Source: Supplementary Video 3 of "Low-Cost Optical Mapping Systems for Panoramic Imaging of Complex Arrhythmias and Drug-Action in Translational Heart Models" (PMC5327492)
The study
The authors build low-cost optical mapping systems from industrial CMOS cameras and LEDs, and test them on isolated, Langendorff-perfused pig and rabbit hearts by filming voltage- and calcium-sensitive dyes.

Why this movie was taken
It is a demonstration of recording at higher temporal resolution, with one standard camera of the four-camera system replaced by a 2.2-megapixel CMOS camera (160 × 220 superpixels, 1000 frames per second). It shows one view of the outer (epicardial) surface of the ventricles of a whole pig heart, loaded with the voltage dye di-4-ANEPPS and perfused with blebbistatin to reduce contraction. The recording covers both electrical pacing and the heart's own sinus rhythm. Colour is normalised fluorescence reporting transmembrane voltage, not natural colour; no colour bar is visible in the two frames seen, so which colours mean depolarised is not stated. Black is masked background. No clock or scale bar is visible; playback time per distinct frame is not stated.

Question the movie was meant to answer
Where does electrical activation appear on the visible heart surface, and how does it spread, under pacing and under sinus rhythm?

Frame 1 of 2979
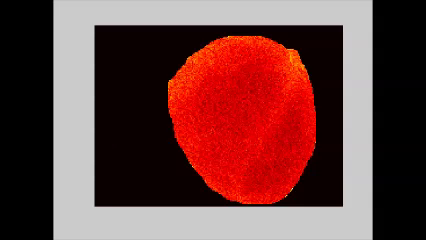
The ventricles of a pig heart, kept alive by perfusing oxygenated solution through the coronary arteries, form a sheet-like network of myocytes coupled by gap junctions. When one cell's sodium channels open, current passes into its neighbours and brings them to threshold, so excitation travels as a wave; calcium current then holds a plateau until potassium currents repolarise the tissue. In sinus rhythm, the sinus node's impulse passes through the AV node and the fast Purkinje network, which in pigs penetrates deep into the wall, so the epicardium typically activates from several breakthrough sites almost together. A pacing electrode instead should launch a single wave that spreads from cell to cell, faster along the fibres than across them. The experiment compares these two routes, with di-4-ANEPPS in the membranes reporting voltage and blebbistatin blocking myosin so motion does not distort the signal.

At this moment the epicardium is nearly uniform in voltage, with no sharp front separating excited from unexcited muscle. The myocytes are probably at rest between beats, though a shared plateau would look equally even until a wave shows the signal's polarity. The upper flanks, probably toward the base, differ slightly; this could be residual repolarisation, or merely weaker signal at the curved edge.

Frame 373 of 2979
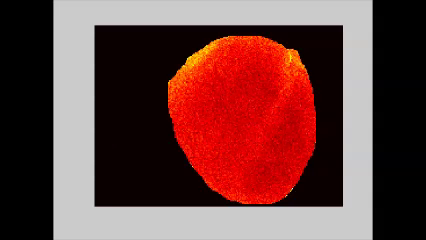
The ventricular myocytes stay at rest through this interval, while a patch on the upper left edge of the view has fired, probably atrial muscle rather than ventricle. The surface held an even voltage until late in the interval; then the dye signal rose along that edge within about 40 frames and levelled off, while the muscle beside it did not follow. Ventricular myocytes are joined by gap junctions, so excitation starting there should have driven its neighbours within that time. The fibrous ring that insulates atria from ventricles would explain why it did not. If so, the earlier even state was rest, and this direction of signal change probably means depolarisation; a wave crossing the ventricles would confirm it.

The tip of the opposite upper flank rises weakly about 50 frames later, just as the interval ends. Two patches on either side of the base firing in sequence would suit the two atrial appendages, excited one after the other, though a signal change at the curved edges remains possible. A faint oblique band on the right has stayed steady and may mark a coronary vessel and fat in the groove between the ventricles.

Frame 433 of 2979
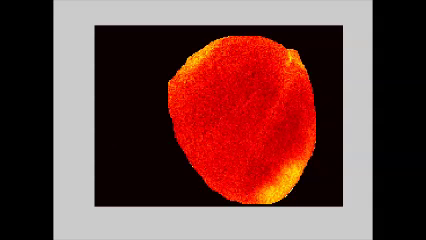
A wave of excitation now enters the visible epicardium at the lower right margin, probably near the apex. For most of the interval the muscle there stayed even. The dye signal then shifted in a strip along the edge, and the strip grew stronger and broader, its border moving inward and a faint extension climbing the right margin. Myocytes at that border are probably opening sodium channels as current arrives through gap junctions from neighbours already depolarised, which would make this signal direction depolarisation. The soft border is expected, because light scatters and each pixel averages myocytes through some depth of wall.

The strip lit along its length rather than from a point, so the wave probably came round from the hidden side, perhaps from a pacing electrode there, though a sinus breakthrough near the apex remains possible. The upper left patch has stayed high throughout without sending a wave into the muscle beside it, which fits atrial tissue holding its own action potential behind the insulating ring. The ventricular wave begins far from it, about 115 frames after that patch rose.

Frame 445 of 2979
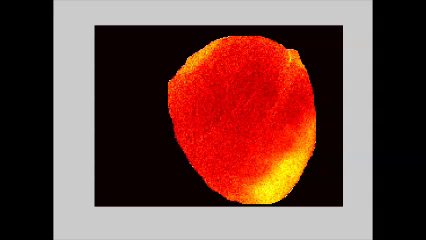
The wave is now spreading through the ventricular wall from the lower right margin, with each newly depolarised band of myocytes passing current to the resting muscle ahead. The border moves steadily inward while the excited zone climbs the right margin, and the muscle already excited grows stronger in signal instead of recovering. That fits cells held on their calcium-supported plateau, which in ventricle far outlasts the passage of a front, and strengthens the reading that this signal direction is depolarisation.

Signal behind the border builds over several frames, and a weak rise reaches well ahead of it, into the formerly quietest muscle near the right margin. Gap-junction current alone reaches only a millimetre or so, so the broad foot probably reflects scattered light and a front tilted through the wall, with deeper layers firing first in places.

No second breakthrough has appeared, which favours a single source such as a hidden pacing electrode, without proving it.

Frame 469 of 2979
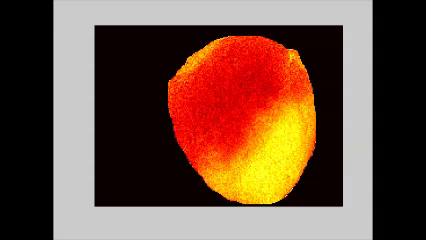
The wave has now recruited more than a third of the visible ventricles, across the lower right, and none of the muscle it excited has begun to recover. A moving border with a sustained signal behind it makes depolarisation by far the best reading, with the cells behind the front held on their plateau.

The front advances unevenly. It moves up the right flank and inward on a slanted border, while a weaker arm creeps from the apex round the lower left margin, leaving a notch of resting muscle between them. Faster conduction along fibres could stretch the wave this way, but the left arm may also be excitation coming round from the hidden side or rising from deeper layers. Its intermediate signal suggests that only part of the wall beneath each pixel has fired.

On the right, the muscle that showed a weak early rise soon reached full signal, supporting a front tilted through the wall. No isolated breakthrough has appeared in the resting muscle ahead, so a single hidden source, perhaps a pacing electrode, remains the simpler explanation.

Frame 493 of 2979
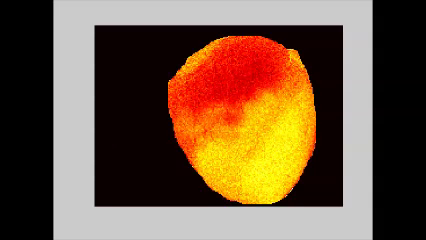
The wave has taken the apical half to two-thirds of the visible ventricles, and its two arms have merged into one front running toward the base. The left side has caught up: the weaker arm reached a strong signal, the resting notch filled, and excitation then spread over the left mid-wall in a broad, pale step while the right-hand border advanced only modestly. Myocytes behind the front still show no recovery, as expected on the plateau.

A wide area rising almost together, first to an intermediate level, suggests a front reaching the epicardium from deeper layers at a shallow angle, perhaps helped by Purkinje fibres, rather than surface conduction alone. The left margin lags the muscle just inside it, which weakens my idea that this arm was coming round from the hidden side, though edge signal is less reliable.

A small central patch is still late, probably where the two arms meet or where deep excitation arrives last. The new area adjoins the front, so a separate breakthrough is not shown, and a single paced source remains possible but less secure.

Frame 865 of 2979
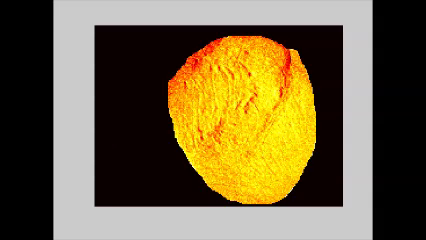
The wave has finished crossing the visible ventricles, and the myocytes now share a prolonged plateau. The central late patch and the basal muscle filled early in the interval, with the top of the base among the last areas to rise. Since then most of the surface has stayed strong in signal; even the muscle excited first near the apex has faded only slightly, so repolarisation has not clearly begun.

Later, fine ridges emerged and deepened in fixed places, and the oblique band sharpened into a dark line, supporting a vessel or groove there. Their delay after the wave suggests weak contraction: plateau calcium probably activates myosin that blebbistatin has not fully blocked, shifting surface texture beneath the pixels. These dark streaks should therefore not be read as repolarised muscle.

The upper left margin also lost signal. Its decline began before the ridges appeared, as expected of atrial tissue that fired ahead of the ventricles and recovers early; motion probably added to it, because the drop deepened alongside the ridges.

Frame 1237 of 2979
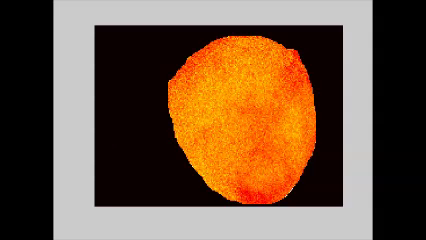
The ventricular myocytes are now repolarising, probably as calcium current wanes and outward potassium currents gain the upper hand. The signal falls slowly over almost the whole surface, with no sharp front. Neighbouring cells, which smooth each other's voltage through gap junctions, drift down together, whereas depolarisation crossed as a moving border.

Recovery is uneven. The apical margin, near where the wave entered, and the right basal shoulder are furthest along, followed by a central band toward the apex; the left mid-wall and a patch on the right flank lag. Order of excitation explains only part of this: the apex and the right flank fired almost together, yet one recovers early and the other late, so action potential duration probably varies regionally.

The ridges and dark vessel line faded before most of this decline, fitting relaxation as the sarcoplasmic reticulum takes up calcium. The upper left margin regained some signal at the same time, so motion had deepened its earlier drop, but it stayed well below its excited level, as tissue that has already recovered should.

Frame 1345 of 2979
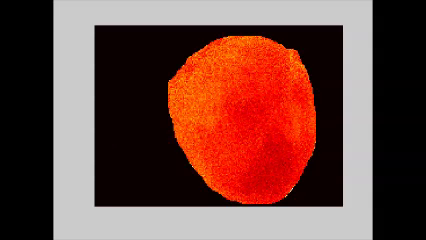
The myocytes have moved into faster final repolarisation, most clearly in the lower right ventricle and the centre. Potassium currents probably now dominate: as voltage falls, the inward rectifier conducts more and speeds the fall, while calcium channels close. The dye signal drops further across most of the surface, and an oval of lagging muscle just inside the apical margin catches up and becomes part of the most recovered zone.

Recovery broadens from this zone and the centre toward the left flank and base, both still lagging. That partly follows activation order, but the right flank, which fired early, again recovers late, supporting regional differences in action potential duration. Gap-junction coupling probably keeps these gradients smooth.

The right basal shoulder barely declines, because it had already made most of its recovery and its resting signal is higher than that of the muscle around it. Being overtaken therefore does not mean that its early fall was false, although signal at the curved edge is less reliable. The surface is still uneven, so repolarisation is incomplete, and sodium channels are probably regaining availability first where voltage is lowest.

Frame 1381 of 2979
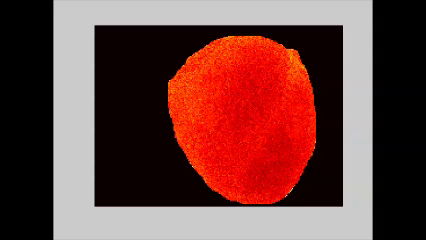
The lagging myocytes are catching up, and the ventricle is becoming more even as repolarisation nears its end. The signal falls most on the left mid-wall and in the right flank patch, the two areas that trailed before, while the recovered centre broadens toward the base. The lower right apical muscle hardly falls further, so its cells have probably settled near rest, where the inward rectifier holds the membrane close to the potassium equilibrium potential and there is little voltage left to lose.

Differences between regions therefore shrink because late muscle finishes, not because a recovery wave crosses the heart; the change remains smooth and gradual. The left margin and basal rim are still somewhat higher, probably the last to recover.

The right basal shoulder does not follow, since it was already close to its own, higher resting level. Its tip drifts slightly upward, too slowly for an upstroke, which suggests motion or an edge effect. No new excitation has appeared.

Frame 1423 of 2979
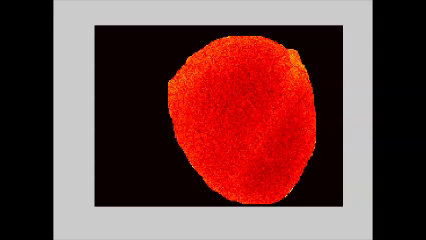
The ventricular myocytes are settling into rest, and repolarisation of this beat is nearly complete. The right flank, one of the last areas to recover, drops to match the apical muscle and joins it in one strip of low signal, while the left mid-wall also falls. The flank's decline slows as the interval goes on, as expected when the inward rectifier holds the membrane near the potassium equilibrium potential; the left mid-wall is still falling at the end and finishes last.

The surface now resembles its even state before the beat. The oblique band returns, slightly higher than the muscle on either side, which fits a vessel and fat contributing little voltage signal rather than a strip of delayed cells. The upper flanks also remain higher, as they were before excitation, so I was probably wrong to call the left margin simply late: part of its signal is likely a standing offset at the curved edge.

No new wave appears; sodium channels have probably largely recovered, leaving the tissue excitable again.

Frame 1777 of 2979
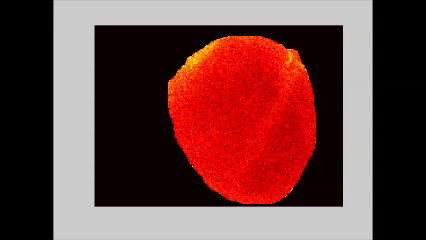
The ventricular myocytes stay at rest through this interval, held near the potassium equilibrium potential, while a patch on the upper left edge probably begins the next beat. The ventricular signal drifts only slightly lower and evens out, and the oblique band stays in place, as expected of fixed anatomy. Late in the interval, the upper left patch rises clearly while the adjacent muscle stays quiet.

The same patch rose before the previous ventricular wave, about 1,425 frames earlier. Recurrence before a beat, without direct spread into the ventricle, strengthens the reading of atrial tissue, perhaps an appendage driven by the sinus node. The fibrous ring between atria and ventricles would block direct spread and leave the slow AV node as the route, producing a delay. That does not make the last ventricular beat a conducted one: a single wave from the hidden side still suits a ventricular electrode, with the atria beating on their own. A ventricular wave after this atrial rise would show the conducted delay; motion at the edge remains an alternative.

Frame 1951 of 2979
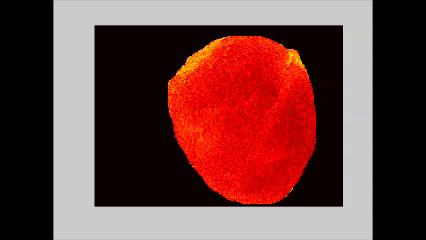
The next ventricular beat is probably starting, this time inside the visible surface. The ventricular myocytes rest through most of the interval; then a diffuse patch on the left mid-wall rises, with no border leading in from the margin. Such an island suggests excitation emerging from deeper layers, probably fed by Purkinje fibres. A fainter, separate rise has begun toward the lower right about five frames later, with resting muscle between the two.

The upper left patch has stayed high, and the right basal shoulder tip brightened about 50 frames after it, as two atrial appendages firing in sequence might; the same pair rose in the same order before the previous wave. The left mid-wall follows the upper left patch by about 215 frames, a delay that suits AV nodal conduction. If this is the front of the heart, with the oblique band as the interventricular groove, the first breakthrough is on the right ventricular free wall, an early epicardial site in sinus rhythm in other mammalian hearts. Atrial signal, delay and breakthrough together favour a conducted sinus beat.

The previous wave entered differently, near the apex, and only about 115 frames after the atrial rise, which favours ventricular pacing with coincident atrial activity.

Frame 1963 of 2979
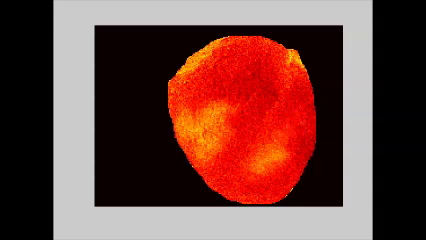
The ventricles are now activating from two separate epicardial breakthroughs, the pattern expected when the Purkinje network delivers one impulse to several depths and sites almost together. The left mid-wall patch strengthens quickly and widens toward the left margin, while the fainter rise toward the lower right grows into a distinct second island with resting muscle all round it. The islands are too far apart, and too close in time, for surface spread from one to the other.

Both gain signal over their whole area more than they advance at their edges, so excitation is probably still rising through the wall beneath them. The authors' description places one breakthrough on the right ventricle and one on the left, which fits the oblique band as the interventricular groove and supply by the right and left bundle branches.

The apical margin, where the previous wave entered, remains at rest, as does the base. This strengthens the reading of a conducted sinus beat now and ventricular pacing before.

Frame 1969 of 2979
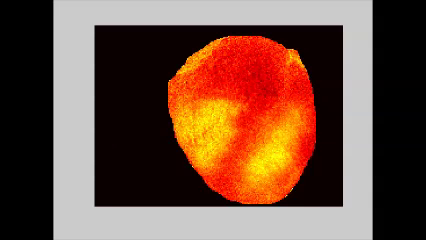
Both breakthroughs now become strong, separate territories of depolarised muscle, which supports Purkinje-delivered activation on either side of the visible ventricles. The left mid-wall island gains signal almost in place and reaches the left margin, while its inner and upper borders move little, so most of its rise probably reflects the remaining depth of wall firing beneath it. The right island, which started later, now matches or exceeds it and stretches into an oblique band up the right flank and down toward the apex. Faster conduction along fibres could draw it out this way, but a row of Purkinje-fed sites firing nearly together would look similar.

An oblique strip of muscle between the islands stays near rest, perhaps along the interventricular groove, where the two fronts should collide. The apical margin has risen only partway and the right margin lags, although the previous wave reached both early. That reversal further supports different origins for the two beats. The base is still mostly at rest.

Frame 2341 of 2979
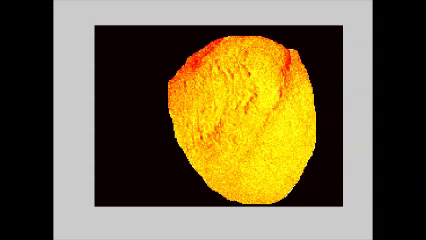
Both excitation fronts have spread and merged, and the visible ventricles now share a plateau in which repolarisation has barely begun. Early in the interval the oblique strip between the islands filled, as expected where two fronts collide, and the apex also reached full signal. The basal muscle, with its top among the last areas, and parts of the right margin followed. If this is the front of the heart, that late base may include the right ventricular outflow tract, which in atrially paced sheep hearts also activates after both ventricular free walls [PMC12259691].

Much later, ridges and the dark groove line deepened while the surrounding signal stayed high. Their resemblance to the previous beat's pattern suggests residual, calcium-driven contraction again, whichever route excitation took.

The upper left patch and the right shoulder tip began losing signal before the ridges became strong, as the upper left margin did in the previous beat. That fits early atrial recovery, since these patches fired first and atrial action potentials are usually shorter; the later deepening along the upper left edge probably adds motion.

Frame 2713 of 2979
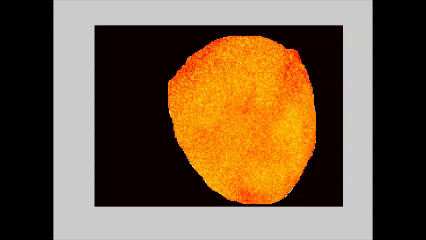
The ventricular myocytes are repolarising again, probably as calcium current fades and potassium currents take over. The signal falls smoothly over almost the whole surface with no moving front, slowly at first and then more plainly.

The regional order resembles the previous beat: the apical margin, right basal shoulder and centre lead, while a patch on the right flank lags. Yet activation took a different route this time, with the apex firing after the two islands. The apex still recovers first and the early-excited right flank still recovers late, so local differences in action potential duration, probably set by channel expression and smoothed by coupling, carry over from beat to beat.

The left mid-wall lags less than it did before, as expected now that it fired first: activation time still shifts recovery, on top of these local differences.

The ridges and groove line fade during the first part of the decline, consistent with relaxation. The shoulder broadens into a diffuse low patch and keeps falling after they fade, as in the previous beat, so early recovery there, perhaps partly atrial, is likelier than contraction, though an edge effect remains possible.

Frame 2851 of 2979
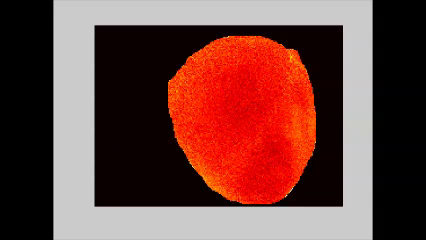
The ventricular myocytes have passed from slow plateau decay into faster final repolarisation. The signal falls gently at first and then more steeply over nearly the whole surface, as expected once potassium currents, including the inward rectifier, dominate.

Recovery grows from the centre, a patch in the lower right ventricle and the apical margin. The last two join as the lagging oval just inside the apex catches up, while the centre broadens toward the base; the right flank and lower left margin trail. In the previous beat the left mid-wall was the last to recover; now it finishes ahead of the right flank, because it fired early this time. The centre recovers early in both beats although it fires no earlier than the muscle around it now, which points to intrinsically shorter action potentials there. With gap junctions smoothing such differences, recovery spreads as a gradient without a sharp front.

The upper left margin changes little, consistent with atrial tissue that had already recovered. The right shoulder slows and is overtaken because it nears a higher resting level than the muscle around it, so its early fall may still be genuine early recovery.

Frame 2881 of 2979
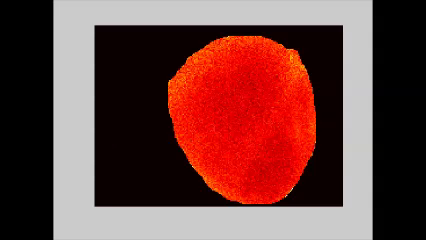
The late-recovering myocytes are now catching up, so the ventricle evens out as this beat nears rest. The signal falls steadily along the right flank and left mid-wall, and the recovered centre widens toward the left and base. The lower right apical muscle changes little, suggesting that its cells are already close to the potassium equilibrium potential and have little voltage left to lose. The lower left margin falls more gradually and still trails.

The previous beat finished in much the same way, although its excitation entered by a different route, which again favours intrinsic regional differences in action potential duration. The left side is further along relative to the right flank this time, as its earlier excitation predicts. The faint oblique band still separates the centre from the apical zone, probably the vessel or groove seen before.

The upper left edge and the body of the right shoulder stay level, as tissue already recovered should, and the shoulder tip rises only marginally before easing back, so an edge effect is likelier than new atrial excitation. No new ventricular wave appears.

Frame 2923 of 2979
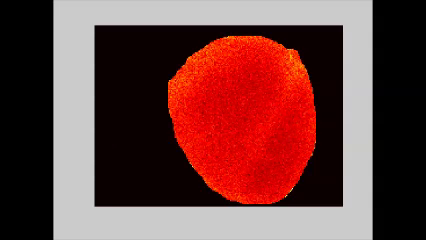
The last ventricular myocytes are completing repolarisation, and this beat is nearly back at rest. The right flank, which trailed throughout, falls first and fastest here, joining the already recovered lower right muscle in one low oblique strip. The left mid-wall and lower left margin decline more gently. The change then slows, as expected when the inward rectifier brings voltage close to the potassium equilibrium potential and little driving force remains.

As the muscle on both sides falls, the oblique band again stands slightly higher and keeps its place. That fits a vessel and fat contributing a weak voltage signal, rather than a strip of late cells.

The previous beat settled into nearly the same pattern despite its different entry route, so the resting map probably reflects anatomy and standing offsets more than activation history. The upper left edge and right shoulder remain higher than the ventricle but drift down toward their resting levels, so no new atrial beat has begun. No new ventricular excitation appears, although sodium channels have probably largely recovered.

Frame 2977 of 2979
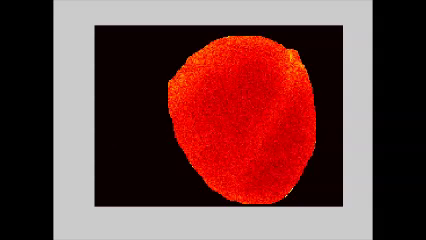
The ventricular myocytes have settled into rest, and the recording ends before another beat begins. The signal falls only slightly further in the centre, then stays almost level, as expected once the inward rectifier holds the membrane near the potassium equilibrium potential. The oblique band keeps its place between the low-signal centre and right flank, again fitting fixed anatomy rather than muscle still recovering.

The upper left patch, which rose before both ventricular waves, shows no clear new rise. That is not surprising, because its two rises were about 1,425 frames apart and only about 1,250 have passed since the second. Sodium channels have probably recovered, but without a new wave the movie cannot show that the tissue is excitable.

The contrast between the beats remains the main evidence: one wave swept in from the lower right margin, while the other began at two separate islands, probably sinus excitation delivered by Purkinje fibres. The authors describe the first as electrically paced and the second as sinus rhythm. No stimulus marker is visible, so where the electrode sits remains an inference.

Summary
Ventricular myocytes pass excitation through gap junctions, hold a calcium-supported plateau, then repolarise through potassium currents. The movie shows two such beats; times are frame numbers because the playback-to-heart time scale is not given.

The epicardium starts near rest. A patch at the upper left edge, probably atrial, rises from about 306 to 341, and the right shoulder tip follows about 50 frames later. By 433 a wave has entered at the lower right margin near the apex, and by 493 it covers the apical half to two-thirds. The ventricles share a plateau by 865, with ridges that suggest weak residual contraction. They repolarise smoothly and unevenly from about 1237 and are near rest by 1423.

The upper left patch rises again from about 1731, and the shoulder tip again follows. A left mid-wall island appears by 1951 with a fainter one toward the lower right, and both are distinct by 1963. The islands grow and merge, leaving a shared plateau by 2341 with similar ridges. Repolarisation is plain by 2713, and the muscle is back at rest by 2977.

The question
The movie shows clearly where activation appears and how it spreads in two different beats. In the first, which the authors describe as paced, one wave enters at the lower right margin and runs toward the base, though unevenly, with a weaker left arm (433–493). It takes roughly 110 frames to cross most of the view. In the second, described as sinus rhythm, two separated islands strengthen almost in place and merge, while the base fires last (1951–1969, merged by 2341). This takes roughly 70 frames, as expected when Purkinje fibres feed several sites. The authors place one island on the right ventricle and one on the left.

The first wave's origin lies out of view. In the authors' four-camera paced recording (Supplementary Video 1), a wave from a site on the neighbouring face enters one view in the same way, as a strip along the lower right margin, so a hidden electrode is a good explanation. No stimulus marker or ECG shows its timing.

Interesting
Local action potential duration varied over the surface but hardly changed between beats: its two maps correlate at 0.93 away from the edges. Recovery was therefore similar overall (1237–1423, 2713–2923), with the apex and centre early and the right flank late. Where the order changed, activation explains it: the left mid-wall recovered last after firing late in the first beat, but ahead of the right flank after firing first in the second. I am fairly confident in intrinsic regional differences, from only two beats. Pacing several sites with motion-corrected or ratiometric imaging would test it.

Fixed ridges deepened during both plateaus (865, 2341) and then faded. They probably reflect calcium-driven contraction that blebbistatin did not fully block; I am fairly sure they are motion. Tracking the surface alongside calcium while raising blebbistatin would test this.

The upper left patch led the ventricles by about 115 frames in the first beat and 215 in the second. If it is atrial, the paced wave pre-empted AV conduction. With the second beat's delay, a conducted impulse would have reached the left mid-wall near frame 520, but that muscle was already rising by about 485, so fusion is unlikely unless AV conduction was faster. The paired, repeated sequence of patch and shoulder tip makes me fairly sure of atrial origin. Atrial electrograms, and pacing before and after AV-node ablation, would decide.

